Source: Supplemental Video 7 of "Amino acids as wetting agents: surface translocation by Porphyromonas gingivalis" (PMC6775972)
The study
The authors place bacteria under soft (0.3%) agar in an anaerobic chamber slide and film the interface between agar and coverslip, to ask how P. gingivalis colonies behave between two surfaces and which genes and metabolites are involved.

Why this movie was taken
It is a comparison with three other oral species under the same growth conditions, at about 85 h of incubation. Left panel: Prevotella intermedia (strain 17), a highly proteolytic species with a type IX secretion system. Middle: Corynebacterium matruchotii (ATCC14266). Right: Streptococcus gordonii (DL-1). No P. gingivalis panel is included. Imaging is phase contrast, in grey, with no fluorescent marker. The stated interval is 15 ms, played at 29 frames per second, video length 12 s. A clock in the right panel runs from 00:00:00:00 to 00:00:12:05; it matches the video length, so it may show playback time rather than real time. Small scale bars appear in the left and middle panels, but their values are not legible or stated.

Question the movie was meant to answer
How do cells of each species behave at and beyond the colony edge under these conditions?

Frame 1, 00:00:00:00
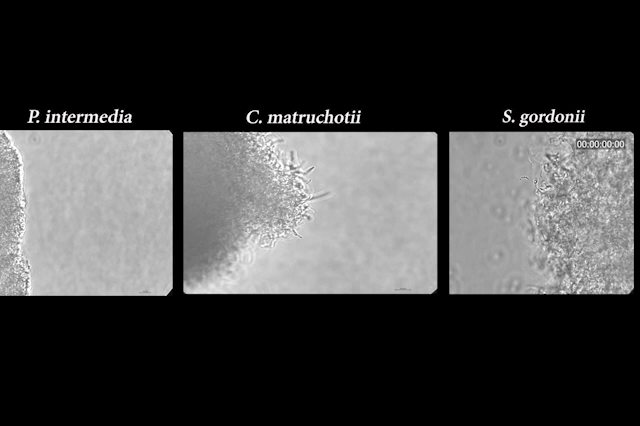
Three oral bacteria, each about 85 h old, grow in the thin anaerobic space between soft agar and coverslip, where a colony can widen by growth pushing cells outward or by cells leaving the edge and travelling. None of the three has flagella. Prevotella intermedia does have a type IX secretion system, machinery that in gliding relatives of the same phylum also drives surface movement, so it tests whether having this system, along with strong proteolysis, is enough to send cells outward. A clip lasting seconds, if the clock is near real time, is too short to show growth; it could reveal only active movement, Brownian jiggling or fluid flow.

At the start, each colony's edge reflects how its cells divide and stay attached. P. intermedia forms a dense mass with a smooth, sharp margin and no resolvable cells beyond it. Corynebacterium matruchotii bristles with filaments, one reaching well past its neighbours into otherwise empty medium, as expected of a species that grows as long, attached cells. Streptococcus gordonii has a looser, ragged border, probably chains of cocci that remain joined after division; the faint rings ahead of it may be out-of-focus cells or debris. A single frame cannot show whether anything moves.

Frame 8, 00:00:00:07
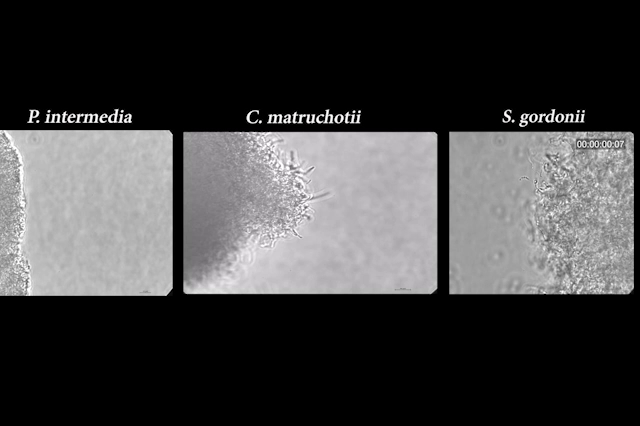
None of the three colonies visibly spreads in this quarter second of playback: no cell leaves the *P. intermedia* margin, the projecting *C. matruchotii* filaments keep their positions and the ragged *S. gordonii* border stays where it was. The slight shift in tone around *C. matruchotii* is an imaging change, since its longest filament neither bends nor advances.

This is only weak evidence against motility. Gliding relatives of *P. intermedia* average about 1.7 micrometres per second [PMC8986121], so even an active cell would travel only a fraction of its length. A short, curved, beaded chain just ahead of the *S. gordonii* mass supports the earlier reading of joined cocci. It moves by no more than a small fraction of a cell width, too little to separate from compression settling, so whether it is held or free to jiggle is still open.

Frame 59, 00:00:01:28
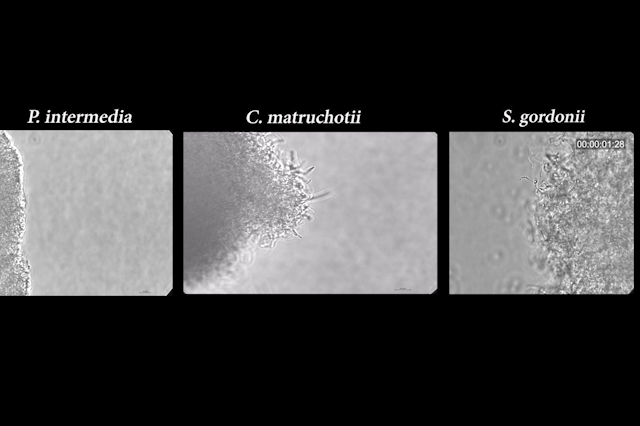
*S. gordonii* is the only species that shows live movement here, and it is movement in place. The curved chain ahead of the border first moves sideways and then back, by about a quarter of a cell width, while keeping its bend, and small patches along the border change. No chain travels outward. A freely suspended chain would be expected to wander farther, so this one is probably held at some point while still being nudged by thermal motion. A faint line from its inner end toward the border suggests that it may still be joined to the colony, with the link out of focus.

The longest *C. matruchotii* filament keeps its angle and reach, as stiff, rooted cells should. *P. intermedia* sends out no cells, but its picture changes only in the way compression changes the empty medium beside it, so it gives little evidence either way about gliding. The real time covered is uncertain, because the *S. gordonii* picture renews only every five or six frames. Growth over hours remains untested.

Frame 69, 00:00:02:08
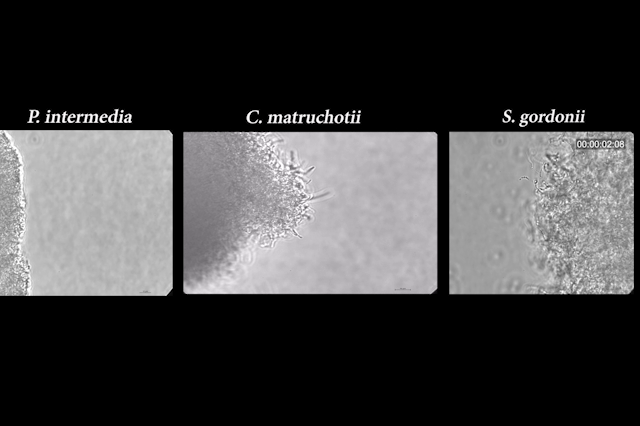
None of the three species spreads in this third of a second of playback. The *P. intermedia* picture is unchanged, even in its finest grain, and the *C. matruchotii* filaments keep their angles.

The *S. gordonii* border adds one detail. Its looped and curved chains, some still joined to the mass and one lying just ahead, keep their bends, and the brighter points within the nearby mass stay in place, while the rounded end cell of a hooked chain and a patch close to it alter slightly. Cells behind the edge are therefore packed or bound together rather than swarming, with a little freedom to rock where they project. The chains' shapes were probably set earlier, as dividing cocci stayed linked and buckled against neighbours and agar, a slow process this clip cannot show.

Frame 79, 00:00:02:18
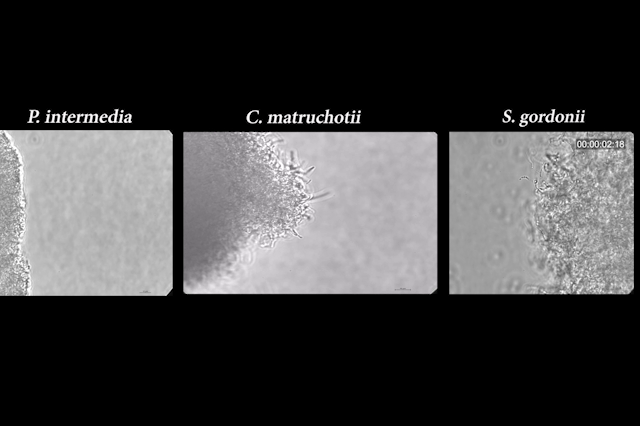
None of the three species sends cells outward over this third of a second or so of playback. The *S. gordonii* chain ahead of the border drifts sideways by a barely measurable amount and keeps its bend, which still fits a chain held at one point. The *P. intermedia* picture is unchanged. *C. matruchotii* briefly returns to its opening tone and then leaves it again, as if its clip had restarted, and no cell crosses the medium beyond it.

The longest *C. matruchotii* filament ends at the same point, but that does not mean it has stopped growing. In other work this species elongates at its filament tips, and its colonies can spread by up to about half a millimetre a day. Even that pace is only about 6 nm per second, far too little to see here. Its steady angle is also weak evidence that it is stuck to the surface, because a stiff, thick-walled filament rooted in the colony would barely sway with thermal motion. The filament therefore probably reached outward by slow growth while staying attached, rather than by travelling.

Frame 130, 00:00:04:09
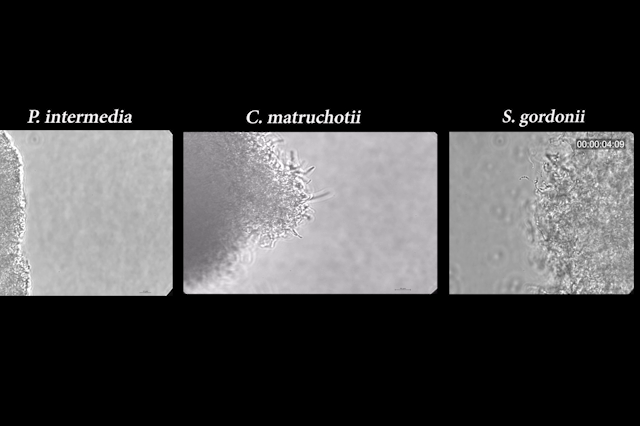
*S. gordonii* keeps moving in place: patches along its border and a few points just behind it alter, and the chain ahead of the border keeps its bend and position to within a small fraction of a cell. None of this carries a cell outward, so it looks like thermal rocking of held cells rather than motility. The *C. matruchotii* filaments keep their places.

*P. intermedia* cannot be judged by movement. Its picture stops changing altogether during this step, even when the other two panels refresh, so it probably shows one repeated image. What it does show is that no resolvable cells lie ahead of the margin at about 85 h. That would fit a secretion system that exports proteins without propelling the cell. In gliding *Flavobacterium*, the type IX motor, powered by the proton gradient, moves cells at about 1.7 µm per second by carrying adhesins such as SprB along the cell surface [PMC8986121]. *P. intermedia* may lack suitable adhesins, but energy shortage or binding by matrix could leave the same bare margin.

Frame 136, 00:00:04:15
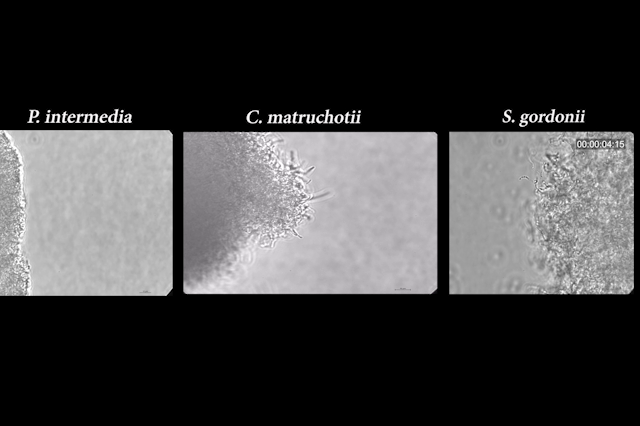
*S. gordonii* again shifts only in place over this 0.2 s or so of playback: the rounded end cell of a hooked border chain changes slightly, and the chain ahead moves sideways by about a tenth of a cell. The *P. intermedia* picture and the *C. matruchotii* filaments are unchanged.

The kind of movement matters. A close relative, *S. sanguinis*, can twitch: type IV pili extend, grip the surface and retract, pulling chains mainly along their length at about 0.7 micrometres per second [PMC4832360]. The *S. gordonii* chain has instead moved across its length, by a fraction of a cell, first one way and then the other. The looped chains at the border and the bright points deeper in the mass keep their places. This fits held cells rocking with thermal motion rather than chains hauling themselves outward, though brief pulls could fall between pictures.

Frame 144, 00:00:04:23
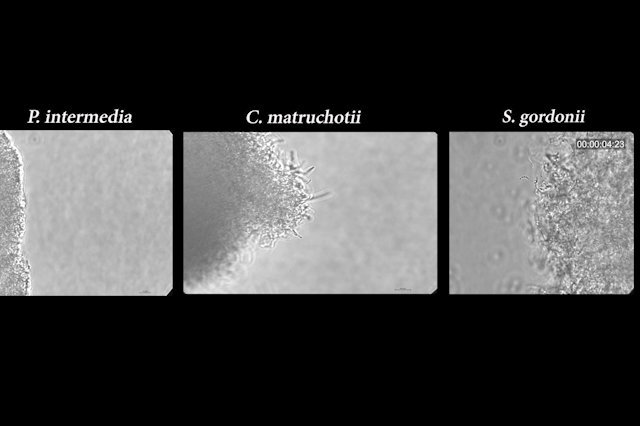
None of the three species can be said to have moved or stayed still over these eight frames, because the *S. gordonii* and *P. intermedia* pictures are simply repeated and *C. matruchotii* returns to its opening tone. That second return suggests that its clip lasts about 2.4 s and then starts again.

The *C. matruchotii* colony is probably a mound rather than a flat sheet. Its interior is dark and unresolved, and part of its flank blurs into rings while neighbouring filaments stay sharp, so cells lie at different heights, probably because growing filaments push up into the soft agar. Those rings keep their size and spacing, so the out-of-focus cells are not visibly shifting in depth.

Short, angled cells along the sharp part of the edge also hold their bends. In other work, corynebacterial daughters can snap into a V within milliseconds when their shared outer wall breaks. No snap is seen, but so short and repeated a clip would catch one only if divisions were frequent.

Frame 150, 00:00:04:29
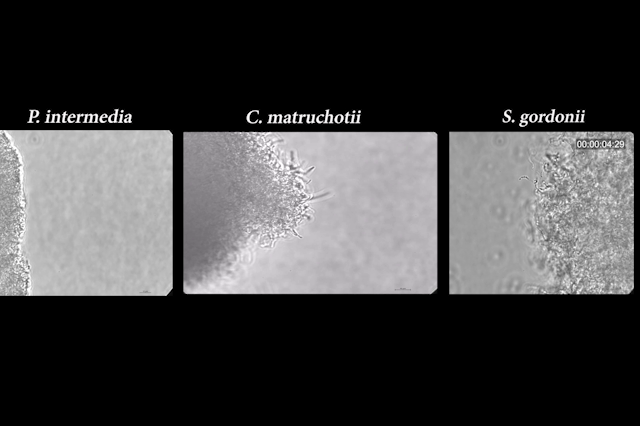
*S. gordonii* shows the only real change in this 0.2 s or so of playback: the chain ahead of the border moves back by about a tenth of a cell width, keeping its bend. *P. intermedia* remains an unchanging picture. The *C. matruchotii* colony changes tone together with the empty medium, at the same point after its clip restarts as before, so this is an imaging change and not cells lysing or altering their density.

Along the lower *C. matruchotii* edge, filaments outline a small loop beside a short projecting cell, and both keep their shape. Such a loop probably formed slowly, as filaments elongated while neighbours or agar held parts of them and forced them to bend, although separate cells overlapping at different heights could look similar. Either way, it fits an edge built by growth and attachment. Here, as in the *S. gordonii* chains, the cells' arrangement records past growth.

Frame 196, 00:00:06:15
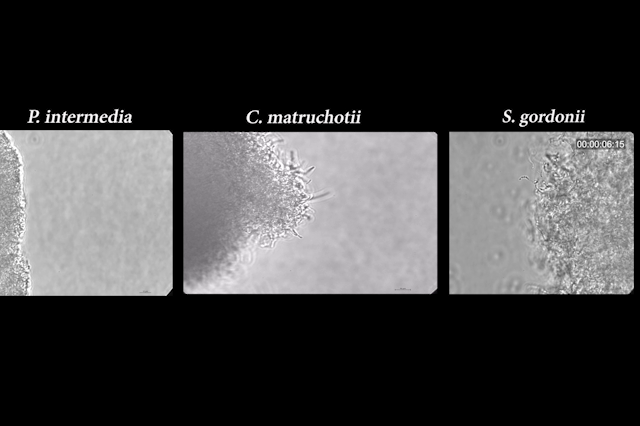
The end cell of a hooked *S. gordonii* border chain changes its appearance markedly over this 1.5 s or so of playback, while the rest of the chain keeps its place. The cell has probably tilted or risen slightly out of focus, as the free tip of a chain anchored at its base would. A second group of linked cells at the border, near the edge of the field, shifts by about a quarter of a cell, and the chain ahead drifts slightly but stays within its earlier range. These cells rock in place; none travels outward.

A faint, thin curved strand ahead of the border shifts only slightly. It is probably an out-of-focus chain. Small, back-and-forth displacements argue against steady pulling by pili, though a brief pull cannot be told from thermal motion. Streptococcal surface adhesins and matrix could supply the grip at the chains' bases, but nothing here identifies the molecules, and confinement by agar alone might suffice.

The *C. matruchotii* filaments keep their lengths and bends. *P. intermedia* remains one unchanging picture, so it adds nothing about movement.

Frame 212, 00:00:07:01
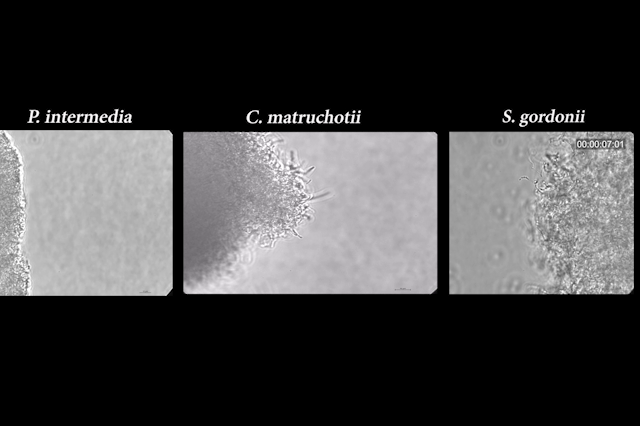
*S. gordonii* continues to move in place over this half second or so of playback. The chain ahead of the border moves sideways by more than a tenth of a cell, and the end cell of the hooked chain changes again, but the looped chains keep their places. The *C. matruchotii* filaments do too.

*P. intermedia* has no resolvable cells beyond its margin, and although its repeated picture cannot show movement, that absence bears on its proteolysis as well as its secretion system. Secreted proteases could in principle cut the surface proteins that hold neighbours together and so scatter freed cells in the medium over 85 h, but none is seen there. Agar is a polysaccharide that proteases cannot digest. The proteases probably serve mainly to release peptides as food, as in other work. This clip does not measure protease activity, so it cannot show that the enzymes are active here.

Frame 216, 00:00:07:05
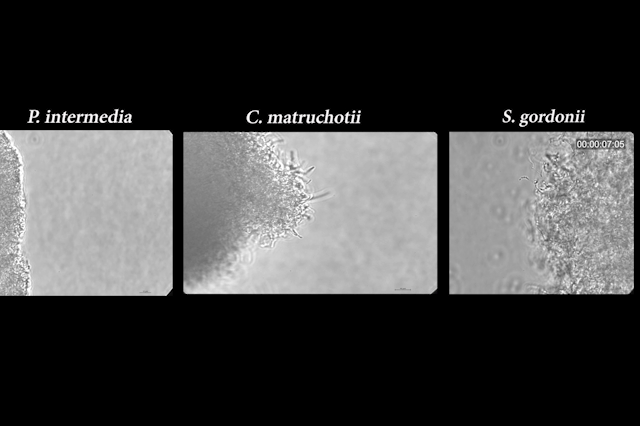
No new evidence of movement arrives in these four frames. The *S. gordonii* and *P. intermedia* pictures repeat, and *C. matruchotii* returns once more to its opening tone as its short clip restarts.

Behind the *C. matruchotii* edge, where the colony is thin enough to show texture, the cells nevertheless show the same grainy pattern through the 2.4 s or so that the clip lasts, as do the marginal loop and the short cell beside it. So the stillness probably extends some way inward, although the darkest interior stays unreadable and so short a clip would miss slow rearrangement. Entangled filaments could lock each other in place. The waxy mycolic acids in corynebacterial envelopes, which promote clumping in other work, might add to this, but the movie cannot separate tangling from adhesion.

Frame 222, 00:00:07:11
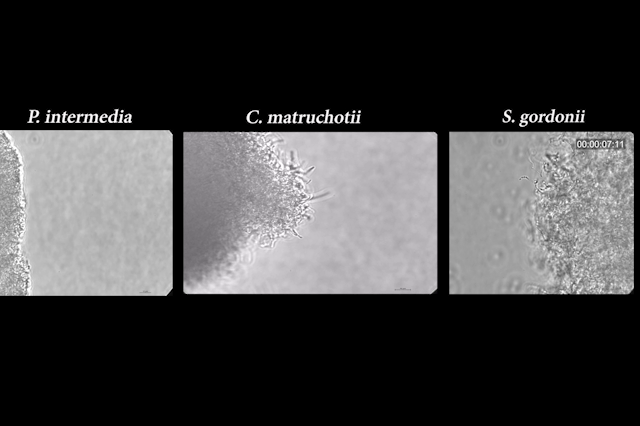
*S. gordonii* again moves only in place over this 0.2 s or so of playback: the chain ahead of its border drifts back by about a tenth of a cell. The *P. intermedia* picture is unchanged, and *C. matruchotii* shows only another change of overall tone, an imaging effect shared with its empty medium.

The longest *C. matruchotii* filament keeps its place, but its outer part looks softer and more strongly haloed than the short filaments at its base. It therefore probably lies slightly above or below them, perhaps because it grew at a slant between coverslip and agar rather than flat along the glass. A blurred tip makes the cell's true end hard to locate, so this filament is a poor gauge of small extensions. No separate cells can be made out in the medium ahead of it, which fits a colony that reaches outward by attached growth rather than by releasing cells.

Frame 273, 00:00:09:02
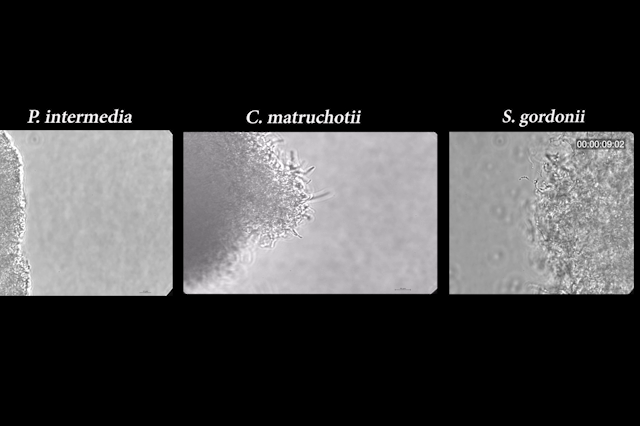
A group of linked *S. gordonii* cells at the border, near the edge of the field, shifts and turns over this 1.7 s or so of playback, by a bit more than half a cell width, mostly along the border and slightly inward. This is the largest displacement in the colony so far, yet the cells stay joined to the mass. The chain ahead and the looped chains stay close to where they were. Local rocking or settling of a loosely held chain fits better than active travel, although a single small pull could not be excluded.

No resolvable chain breaks or visibly lyses. In streptococci generally, wall-cutting enzymes must split the shared septum before daughter cells part. Cocci still joined after 85 h suggest that this cutting is incomplete, which would limit how easily a non-motile colony sheds single cells. The chain ahead probably grew out or was left there earlier.

The *C. matruchotii* filaments keep their places. *P. intermedia* still has no cells beyond its margin, but its unchanging picture cannot test gliding.

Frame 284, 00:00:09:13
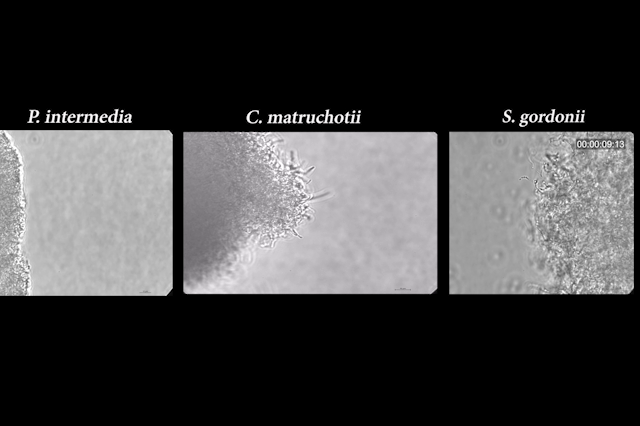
*S. gordonii* alters only slightly over this 0.4 s or so of playback. The hooked chain, the ring-like loop and the brightest points well inside the mass hold their places. *P. intermedia* remains the same picture and the *C. matruchotii* filaments are unchanged.

The finer grain between the bright points differs a little from picture to picture, and since the start these differences have slowly built up, most strongly near the border. Flicker alone would not accumulate, so cells in the mass probably rock or shift slightly in place, without any streaming.

Such rocking does not show whether this colony is still growing. Without oxygen, streptococci live mainly by fermenting sugar to lactic acid, and after 85 h acid or sugar shortage may have slowed division. A stalled edge and one advancing slowly by division would look the same here.

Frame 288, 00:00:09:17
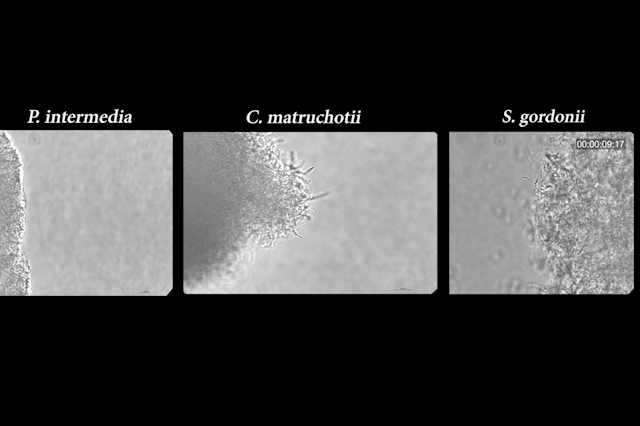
No new evidence of movement arrives in these four frames: the *S. gordonii* and *P. intermedia* pictures are essentially repeated, and *C. matruchotii* restarts its short clip with the usual change of tone. Its marginal loop, the short cell beside it, the grainy texture behind the edge and the out-of-focus rings all match.

The growth rate quoted earlier for this species needs a caution: that half a millimetre a day was, as far as I know, measured in air, whereas this chamber is anaerobic. *C. matruchotii* can live without oxygen, but it then probably gains less energy per unit of food and extends its filaments more slowly. The colony's bristling edge would then record slower outgrowth over the 85 h, and a few nanometres per second becomes an upper guess. The clip cannot measure either rate, so it still tests only for fast movement.

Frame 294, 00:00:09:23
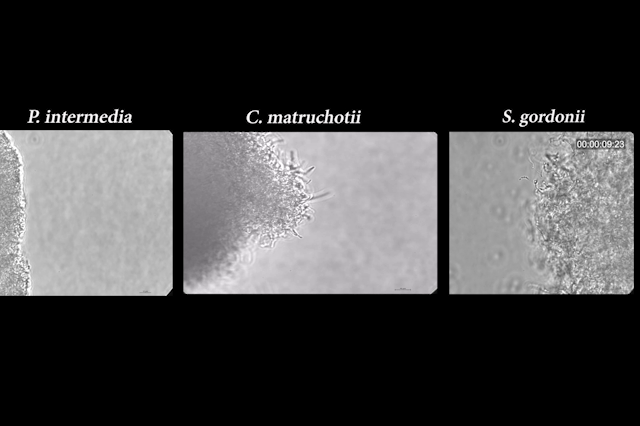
*S. gordonii* again changes only slightly over this 0.2 s or so of playback, chiefly at the end cell of the hooked chain. *P. intermedia* remains the same picture, and the longest *C. matruchotii* filament holds its angle and reach while only the overall tone shifts, an imaging change.

A tiny speck just beyond that filament's tip also keeps its distance from it. In this study's separate film of antibiotic-treated *P. gingivalis*, some specks ahead of the colony wander visibly within seconds, whereas its film of inert fluorescent beads shows them held still. So loose particles can jiggle in this kind of chamber, and the speck beyond *C. matruchotii* is probably trapped in agar or stuck to the glass, unless it is only an optical mark. Within this movie, the swaying *S. gordonii* chain shows that sub-cell movement can be seen in that panel, so the lack of outward travel there means more than it does for *P. intermedia*.

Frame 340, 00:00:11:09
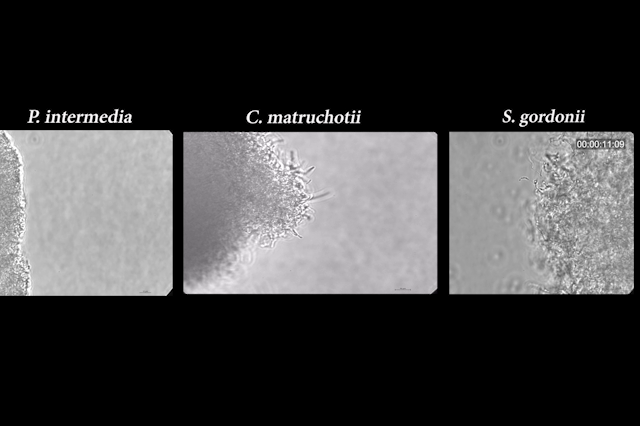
The *S. gordonii* chain ahead of the border moves sideways by about a quarter of a cell width over this 1.5 s or so of playback, returning to a position it held near the start. It keeps its bend and does not advance, so it is behaving like a chain held at one point and pushed about by thermal motion, not one hauling itself outward. Patches along the border alter too, while the ring-like chain and the bright points deeper in the mass keep their places. The *C. matruchotii* filaments keep their angles and reach, and *P. intermedia* remains one unchanging picture.

Anaerobic growth may bear on what holds this colony together. In other work, *S. gordonii* depends on hydrogen peroxide, made with oxygen, to release DNA, and release is greatest in air [PMC3634736]; such DNA can glue a biofilm. Without oxygen that route should be largely shut, so unsplit chains, surface adhesins and confinement by agar probably matter more here, although DNA from dead cells could still contribute. The movie does not show what holds the chains.

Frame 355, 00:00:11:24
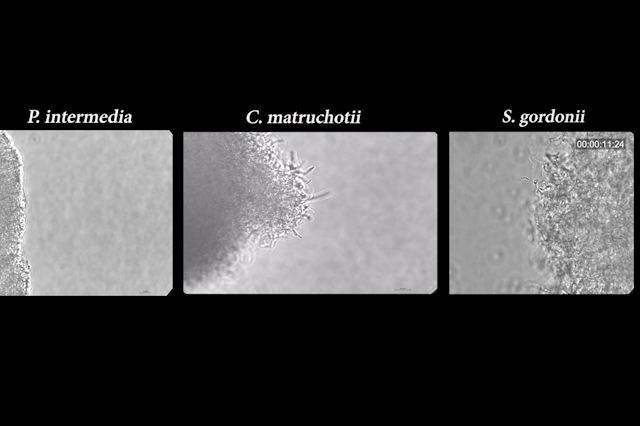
None of the three species sends cells outward over this half second or so of playback. The group of linked *S. gordonii* cells at the border, near the edge of the field, changes a little further, now about one cell width from where it began, while the chain ahead and the bright points behind the border hold their places. The *C. matruchotii* filaments keep their angles, and the *P. intermedia* picture is unchanged.

The best test of emigration is not this clip's movement but where cells lie after 85 h. Slow but sustained emigration, too slow to see in seconds, should have left cells scattered ahead, yet none can be made out in focus beyond *P. intermedia* or separate from *C. matruchotii*, and *S. gordonii* has only chains close to its border, plus unidentified rings. All three therefore probably spread mainly by attached growth, though cells outside the focal plane or field would be missed.

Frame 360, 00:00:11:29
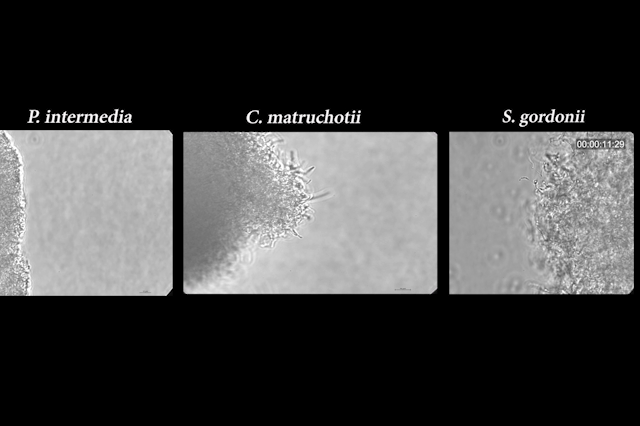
No new evidence of movement arrives in these five frames: the *S. gordonii* and *P. intermedia* pictures are essentially repeated, and *C. matruchotii* restarts its clip, with the marginal loop, the short cell beside it and the out-of-focus rings as before.

Each colony may stay together in its own way: tangled filaments in *C. matruchotii*, unsplit chains in *S. gordonii*, and probably matrix in *P. intermedia*, whose short rods separate after division. In other work, strain 17 makes a viscous, mannose-rich exopolysaccharide and a dense mesh around its cells [PMC2633007], which could explain the smooth margin, though no matrix is resolved here and agar pressure might suffice.

For the comparison, proteolysis plus a type IX system has not left *P. intermedia* cells scattered beyond the margin under these conditions. Whether its cells move at all cannot be read from an unchanging picture.

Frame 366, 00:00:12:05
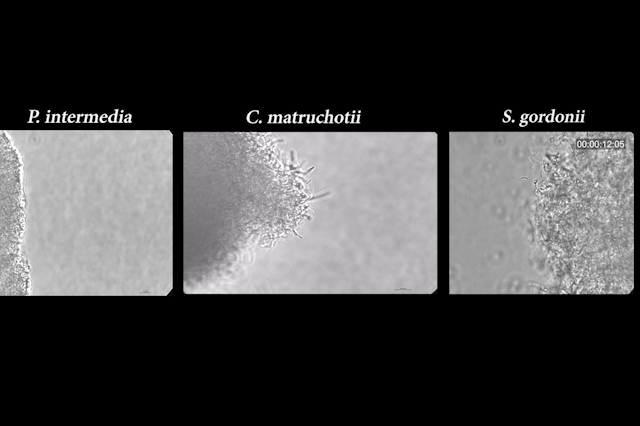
*S. gordonii* ends as it began, rocking slightly in place: the end cell of the hooked chain changes a little and the chain ahead stays within its earlier range. The *P. intermedia* picture is unchanged, and the longest *C. matruchotii* filament keeps its distance from the speck beyond its tip while overall tone shifts, an imaging change.

Agar need not be the whole barrier. In other work, flagellated bacteria swim through 0.3% agar, whose pores are wide enough for single cells. The gel can still press chains, filaments and clumps against the glass, but lone rods leaving *P. intermedia* would probably not be fully blocked. Their absence beyond the margin at 85 h therefore points more toward cohesion and lack of propulsion.

The movie shows three colonies without outward travel, but the evidence differs: live rocking in place for *S. gordonii*, a repeated clip of about 2.4 s for *C. matruchotii*, and effectively one image for *P. intermedia*. It does not test slow creeping or say what holds the cells.

